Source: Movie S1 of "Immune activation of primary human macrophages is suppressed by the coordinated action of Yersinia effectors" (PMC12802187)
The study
The authors infect macrophages, differentiated from human blood monocytes, with Yersinia strains that have or lack individual effectors (Yops, proteins injected into host cells by a type 3 secretion system), and examine gene expression, inflammasome formation and calcium signalling.

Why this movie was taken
It compares intracellular calcium under four conditions, one per panel: mock, uninfected (top left); WAC, an avirulent strain without the virulence plasmid and secretion system (top right); WA314, the virulent wild type (bottom left); WA314ΔH, wild type lacking YopH, a tyrosine phosphatase (bottom right). Cells were loaded with the calcium dyes Cal520-AM and FuraRed-AM. The display is emission 1 (525/50 nm, excitation 488 nm), in false colour from black/blue (low) through green and yellow to red/white (high; bar 0-100, a.u.). Spinning disk, 20x objective, 37°C, 3 frames per minute. Bacteria (MOI 50) were added 3 min after acquisition began; 1 µM thapsigargin was added 120 min after infection as positive control. Clock in mm:ss, 00:00 to 139:40; whether zero is acquisition start or infection is not stated. Scale bar 100 µm.

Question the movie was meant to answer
How does intracellular calcium behave over time in macrophages under each of the four conditions, and do the conditions differ?

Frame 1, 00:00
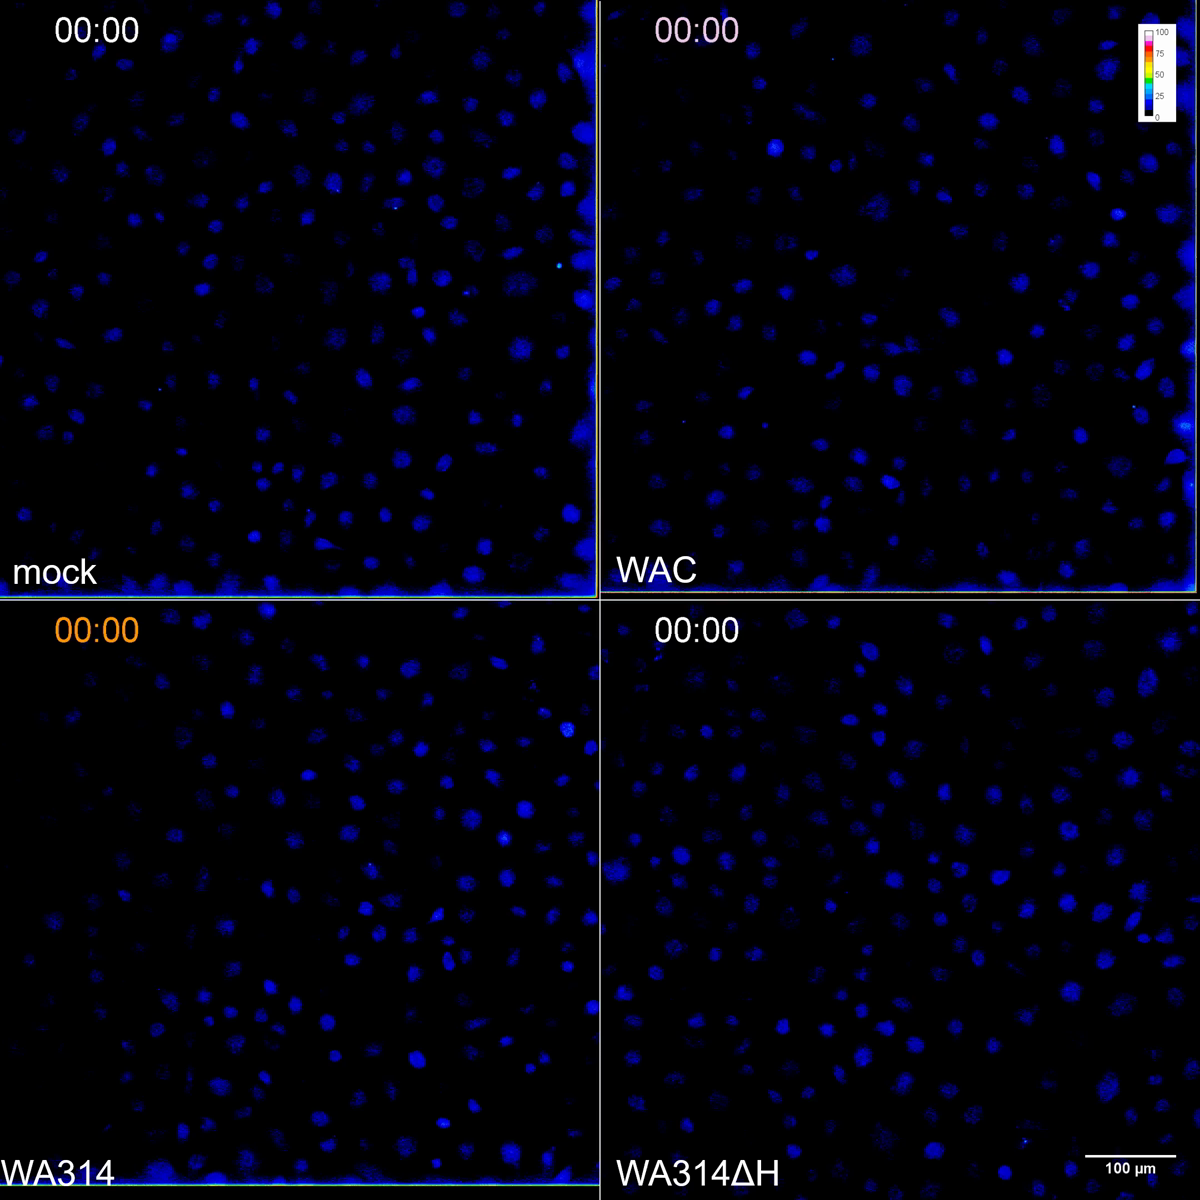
These primary human macrophages keep cytosolic calcium low by pumping it out of the cell and, through SERCA pumps, into the ER. Receptor engagement can reverse this: tyrosine kinases activate phospholipase Cγ, IP3 opens ER channels, and store depletion then opens plasma-membrane calcium channels. Cal520 brightens when it binds calcium, so it should report such events cell by cell.

The experiment separates contact with bacteria from effector injection. WAC presents bacterial surface molecules but cannot inject Yops; WA314 injects the full set; WA314ΔH injects all but YopH. Because YopH removes phosphates from tyrosine-kinase signalling proteins, it could plausibly silence the route to calcium release, and the mutant tests this. Thapsigargin, which blocks SERCA so that stores leak out, will show whether the cells can still respond.

At present all four populations look quiescent. Nearly every macrophage sits near the bottom of the scale, with no cluster of active cells, and the conditions look alike, giving a common baseline. Slightly brighter single cells, such as a few in WAC and WA314, could be spontaneously active or simply hold more dye, since one emission channel cannot distinguish these. The bright rims along some panel edges are probably optical, not calcium. Nothing here yet indicates a response to bacteria.

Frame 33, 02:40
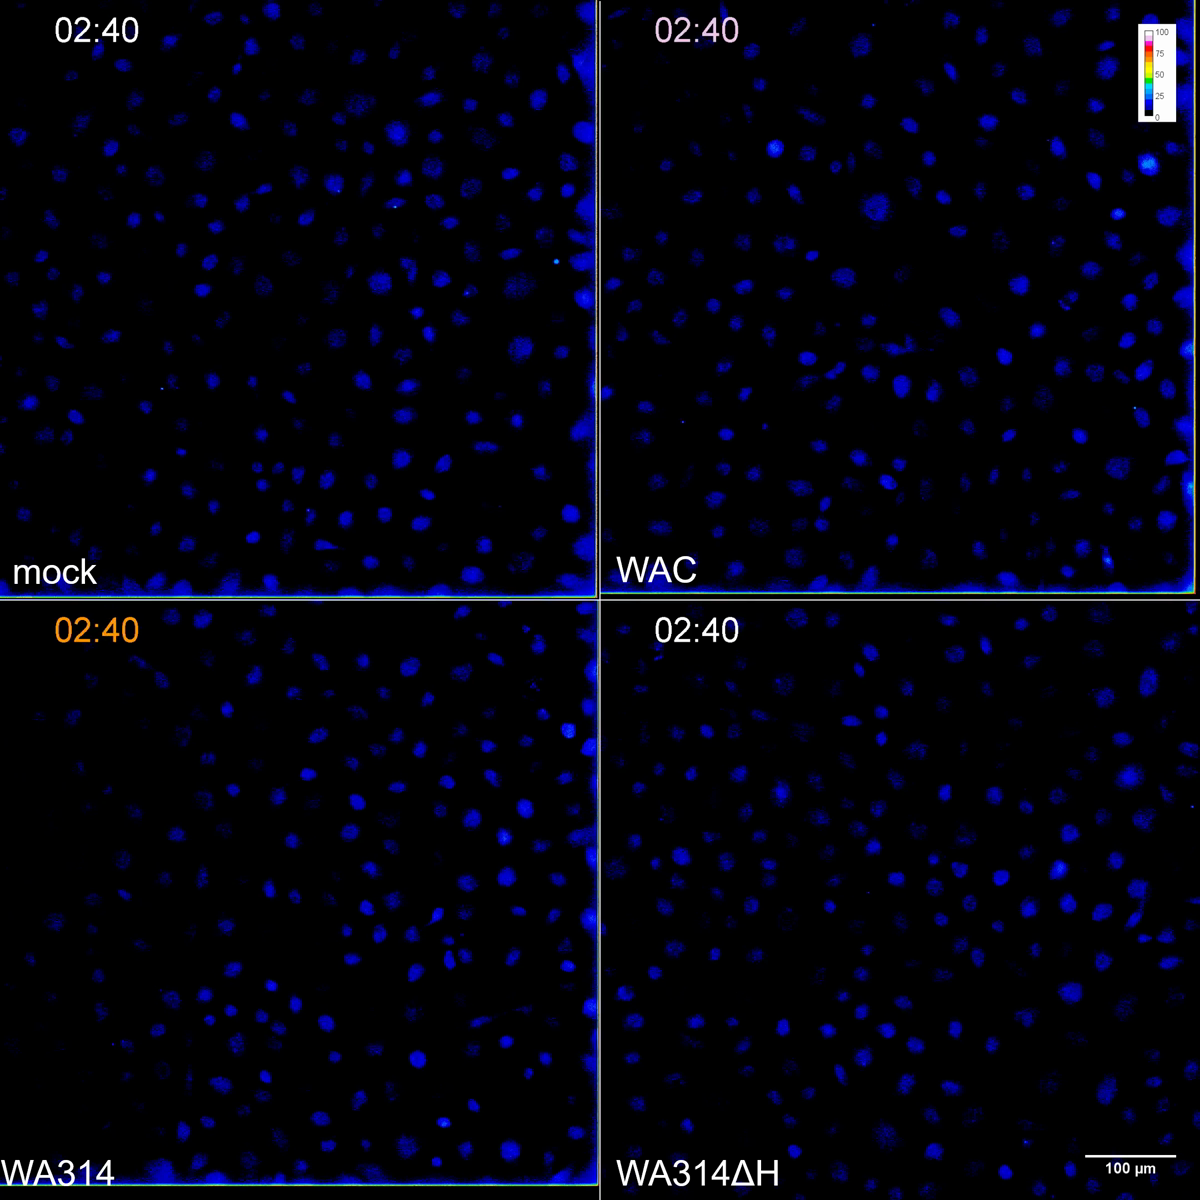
Scattered macrophages are firing brief, isolated calcium transients over a quiet baseline. In WAC, two neighbouring cells brighten at 00:20 and are back near baseline by 01:00; different cells light up by 01:40 and fade by 02:00, and another is raised at 02:40. A mock cell also flashes at 00:20, and WA314ΔH shows an occasional weak rise, so bacteria are not needed for this activity. If the clock starts with acquisition, none have been added yet.

Such short, recovering rises fit small bursts of ER calcium release, probably through IP3 receptors, that SERCA and plasma-membrane pumps quickly clear. The transients do not spread to neighbours, which argues against a shared signal. WAC seems slightly more active, but the events are too few to call a difference.

The brighter WAC and WA314 cells noted at the start stay steadily bright, which favours heavier dye loading or higher resting calcium over spontaneous firing.

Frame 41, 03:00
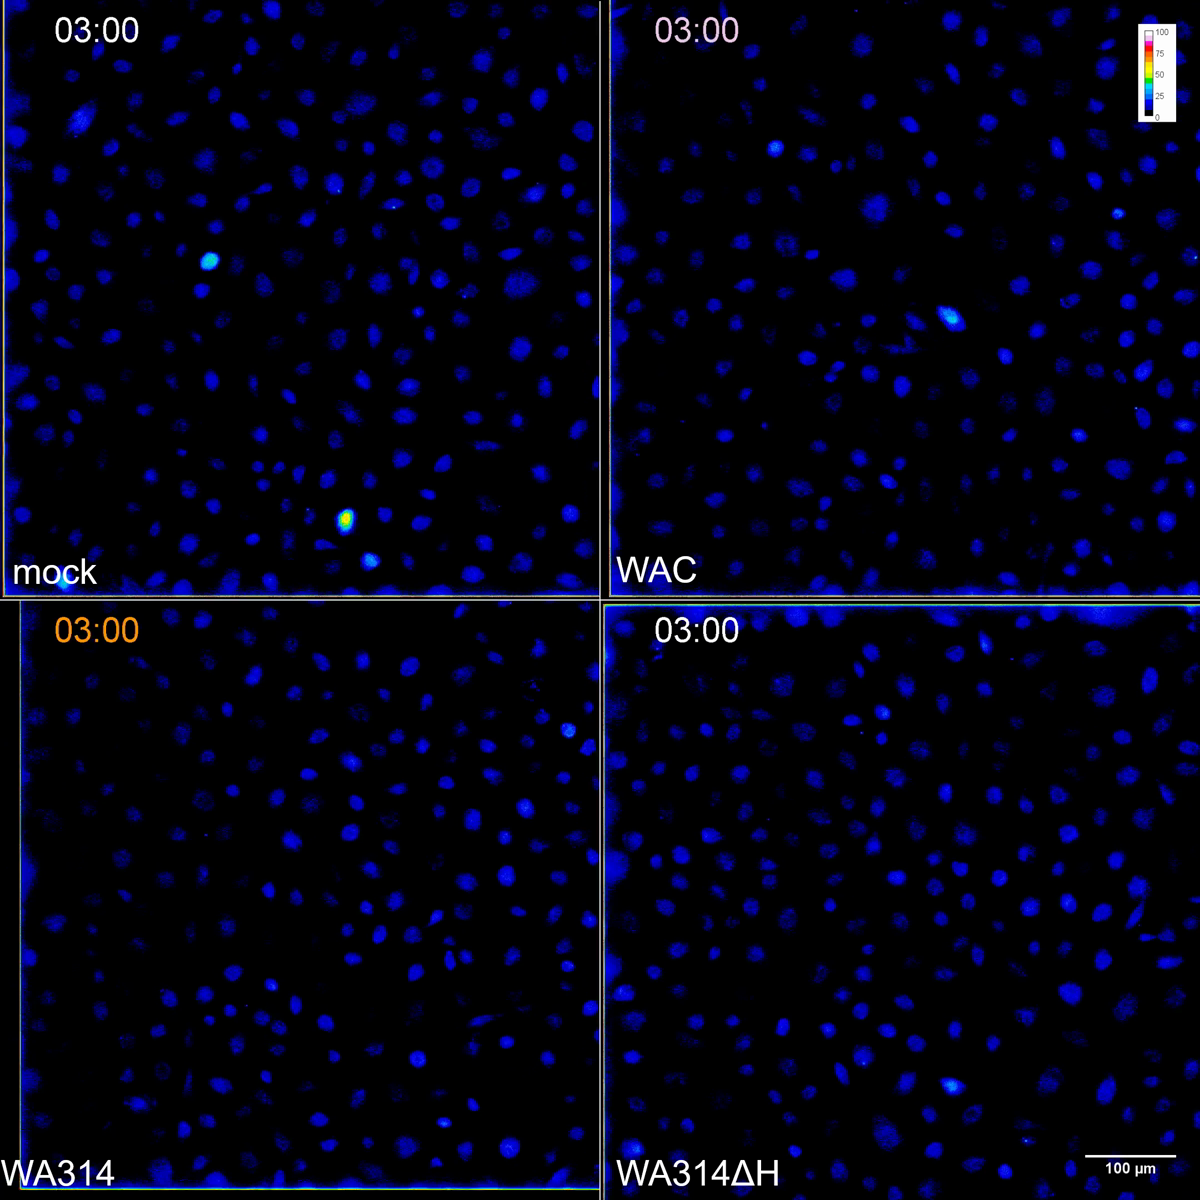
A few more macrophages fire at this moment, and the strongest responders are uninfected. In mock, one cell climbs from baseline to past mid-scale within 20 s, a nearby cell and two distant ones rise less, and most others stay quiet. WAC and WA314ΔH each show one or two modest new rises, while WA314 shows none that is clear. The brighter WAC cell is one that already flashed at 00:20 and 01:20, so single macrophages can fire repeatedly without bacteria.

All four fields jump within their image borders here, and nearly every cell becomes about 15 to 30% brighter at once in all conditions, which a focus shift explains more simply than calcium. The plate was probably moved or handled. This fits the planned addition at 3 min and suggests that the clock starts with acquisition, making the earlier transients pre-infection activity.

Because mock received no bacteria, its rises cannot reflect bacterial recognition or Yops. They may be spontaneous, or triggered by fluid movement; in other cells, shear opens mechanosensitive channels or releases ATP, which drives IP3-mediated calcium release through P2Y receptors. Any bacterial effect must therefore outlast or exceed this background.

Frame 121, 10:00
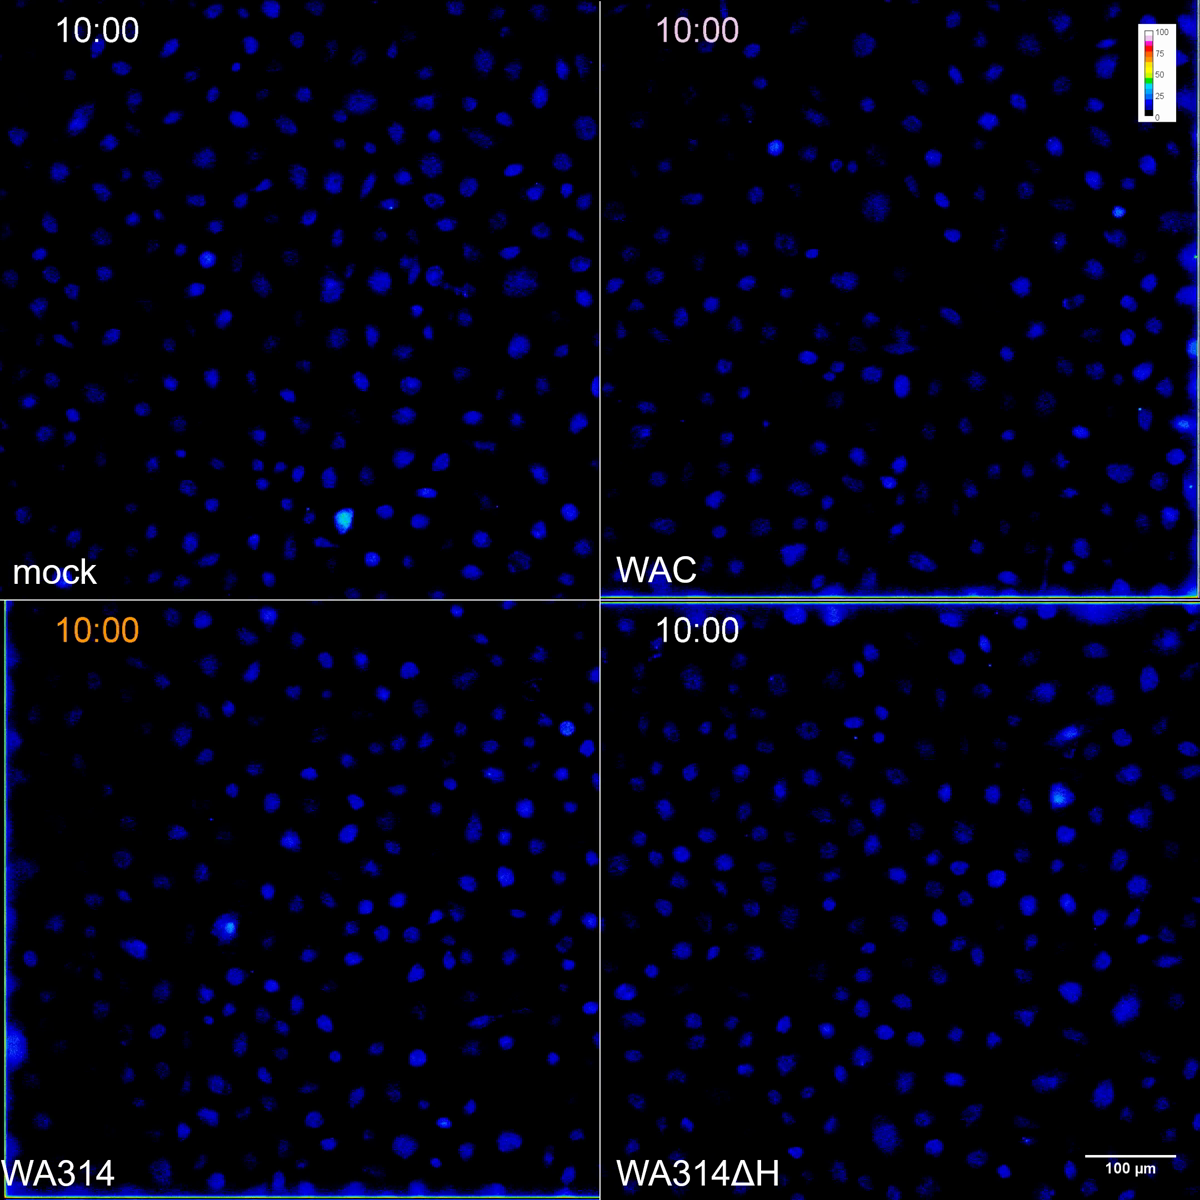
About seven minutes after the planned addition, the macrophages show no collective calcium response to bacteria. Single cells fire asynchronously and equally in all four conditions, with 14 to 17 new rises per field since 03:00, or roughly two per 100 cells per minute. Most are weak, but two WAC cells reach about a third of full scale, at 03:20 and 04:00, and recover within a frame or two. In WA314, different cells rise in turn from 05:20, with about three raised together at 09:00 and one still raised at 10:00. WA314ΔH has two raised cells at 10:00, and WAC shows isolated rises at 07:40 and 09:00 but none clear now. Most bacteria may still be settling and binding, and Yop injection requires host-cell contact, so a YopH effect may not be detectable yet.

The strongest signal is still in mock, where the cell that jumped at 03:00 has stayed raised for seven minutes while slowly declining, and a second cell has nearly recovered. Not every uninfected event is therefore a brief transient. Continued calcium entry or poor clearance, perhaps in a stressed cell, could sustain it. Its neighbours remain quiet, so it is not recruiting them.

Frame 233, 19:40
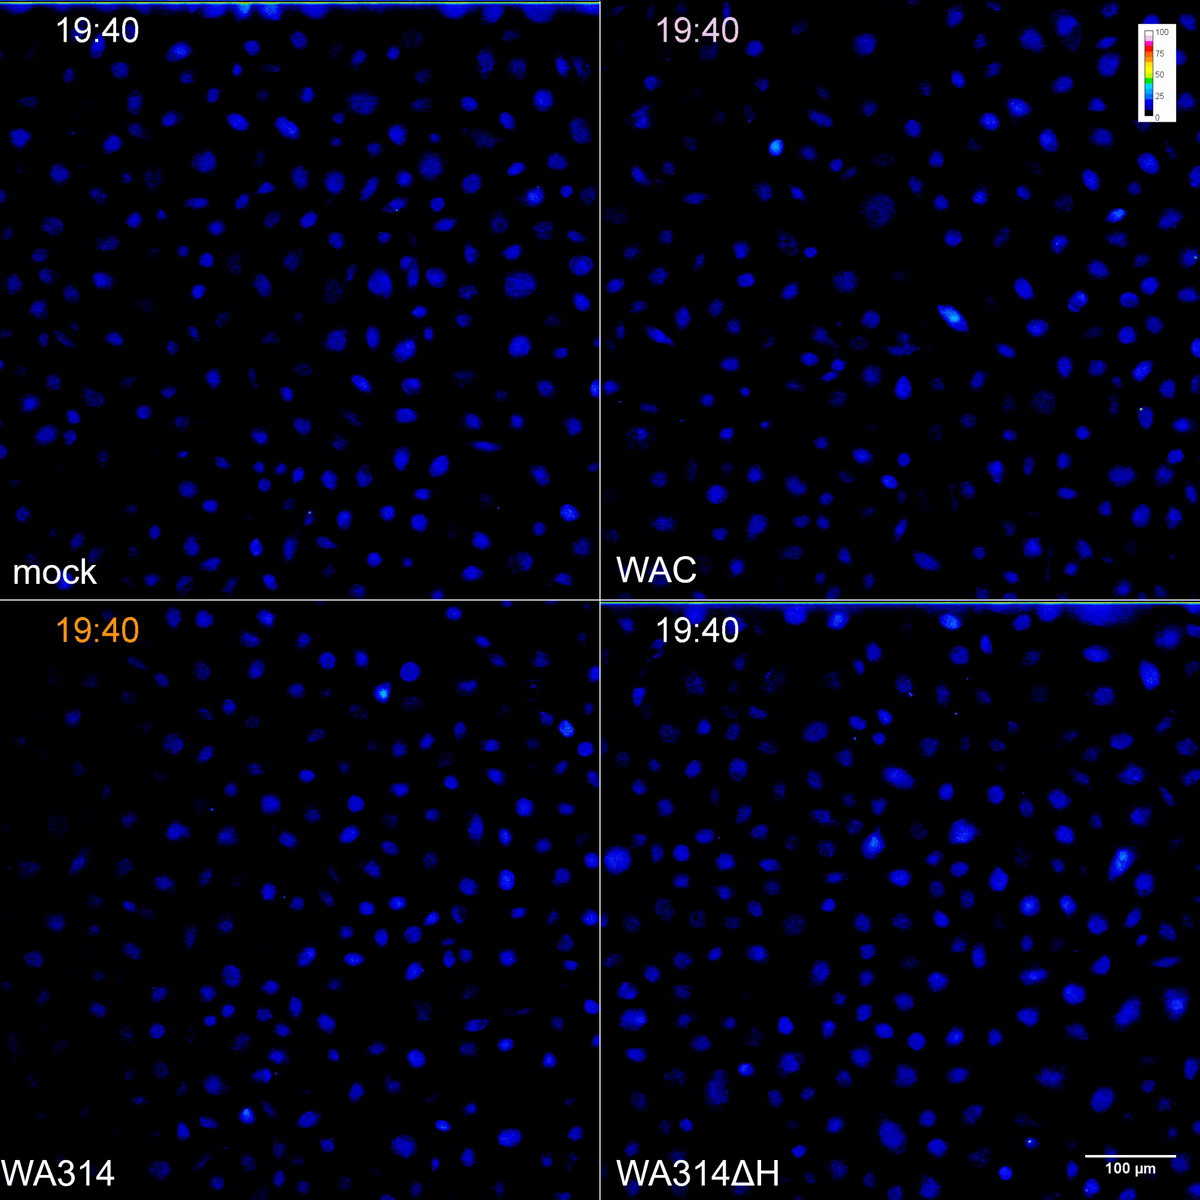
About 17 minutes after the planned addition, macrophages in all three bacterial conditions fire somewhat more often than before, and none yet stands clearly apart. WA314 cells are as active as WAC cells, each giving about four new rises per 100 cells per minute since 10:00, and six WA314 cells are raised together at 16:20. Cells meeting wild-type bacteria can therefore still release calcium at this stage, perhaps because too little Yop has yet been injected to stop them.

WA314ΔH leads slightly, at about five per 100 cells per minute. Few of its cells are raised at 11:40, from 15:00 several are raised at each look in changing positions, and at 19:40 two are clearly raised with about six weaker ones. These rises are small, about a sixth to a third of full scale, and unsynchronised, as expected if each cell responds to its own bacterial contacts. Without YopH, tyrosine-kinase signalling to phospholipase Cγ would probably persist, but the difference is still too small to claim this.

Mock continues to fire at about three per 100 cells per minute. Its long-raised cell fades by about 15:00 and is now at baseline. Its pumps could therefore still clear calcium, which weakens the idea of irreversible damage.

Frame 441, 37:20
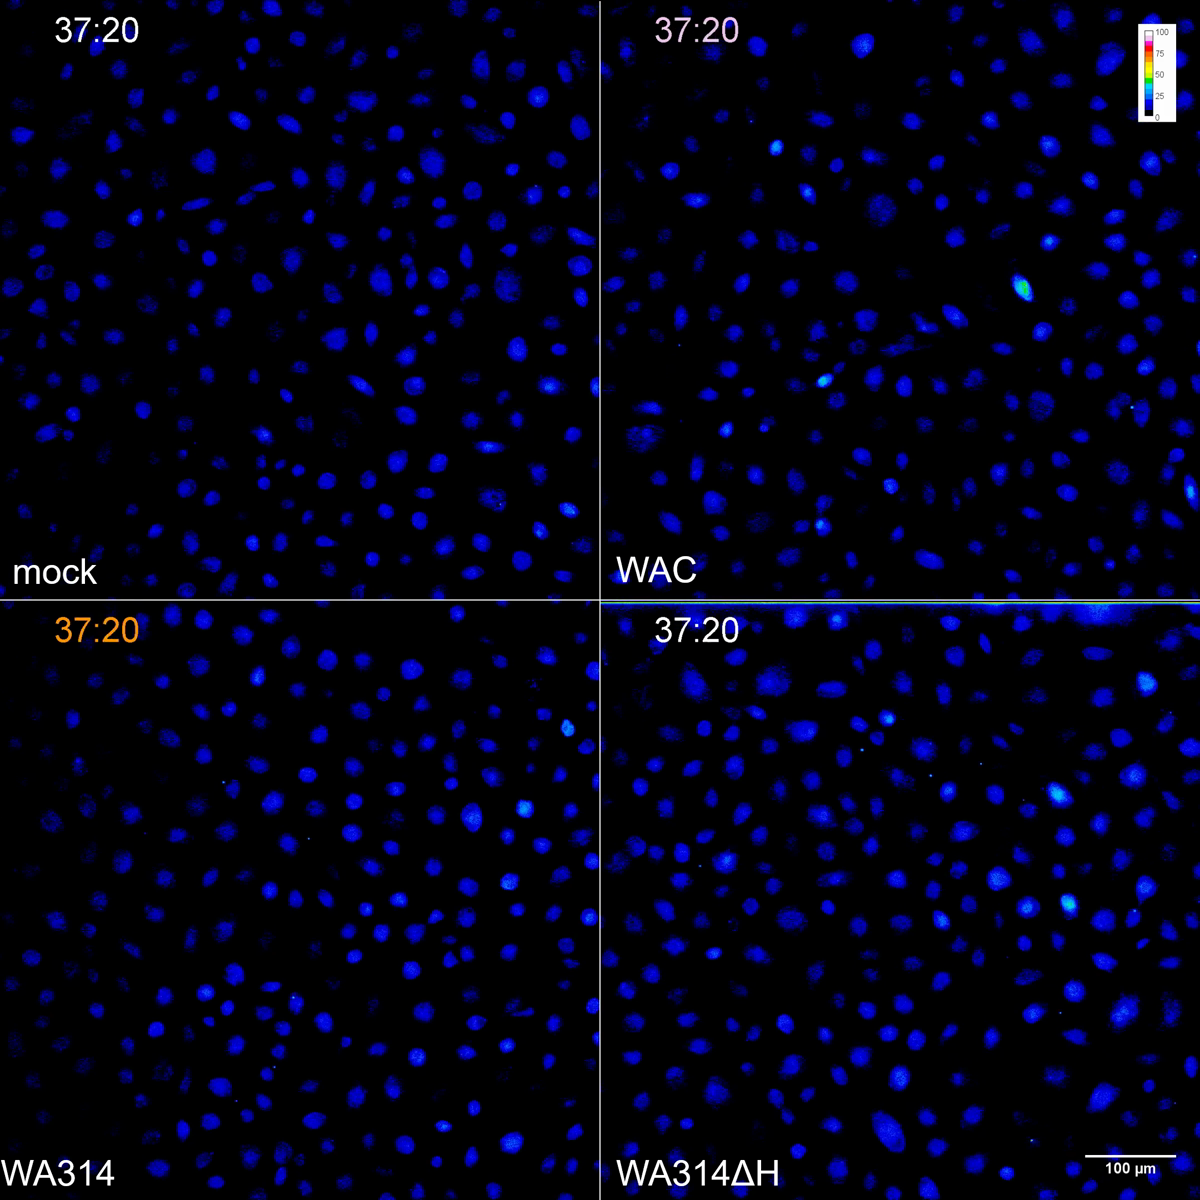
Macrophages exposed to WA314 are falling silent about 34 minutes after the planned addition, while those exposed to WAC or WA314ΔH have become more active. WA314 cells keep firing until about 27:00, then give only scattered rises until 34:20 and none that is clear now. Since 19:40 they average little over one new rise per 100 cells per minute, below mock at about four. WA314ΔH and WAC both reach about ten.

This is the pattern expected if injected YopH shuts down tyrosine-kinase signalling to phospholipase Cγ once enough has entered. In neutrophils, YopH reduces phosphorylation of Syk, SLP-76 and PLCγ2 (PMC7241846). That WA314 drops below mock suggests that it also suppresses spontaneous activity, not only the response to bacteria. Removing YopH restores firing to the WAC level, although one field per strain cannot exclude well-to-well differences.

In WA314ΔH many cells show small rises at 31:40 to 34:20. One is raised at 31:40, at baseline by 35:40 and bright again now, which suggests repeated release and clearance of ER calcium. In WAC, a cell at about mid-scale now was also raised at 31:40 and dimmer between, so bacterial contact without Yop injection is enough. Mock fires occasionally, including one strong event at 25:20. Only about one cell in 20 or fewer is raised at any moment in any field.

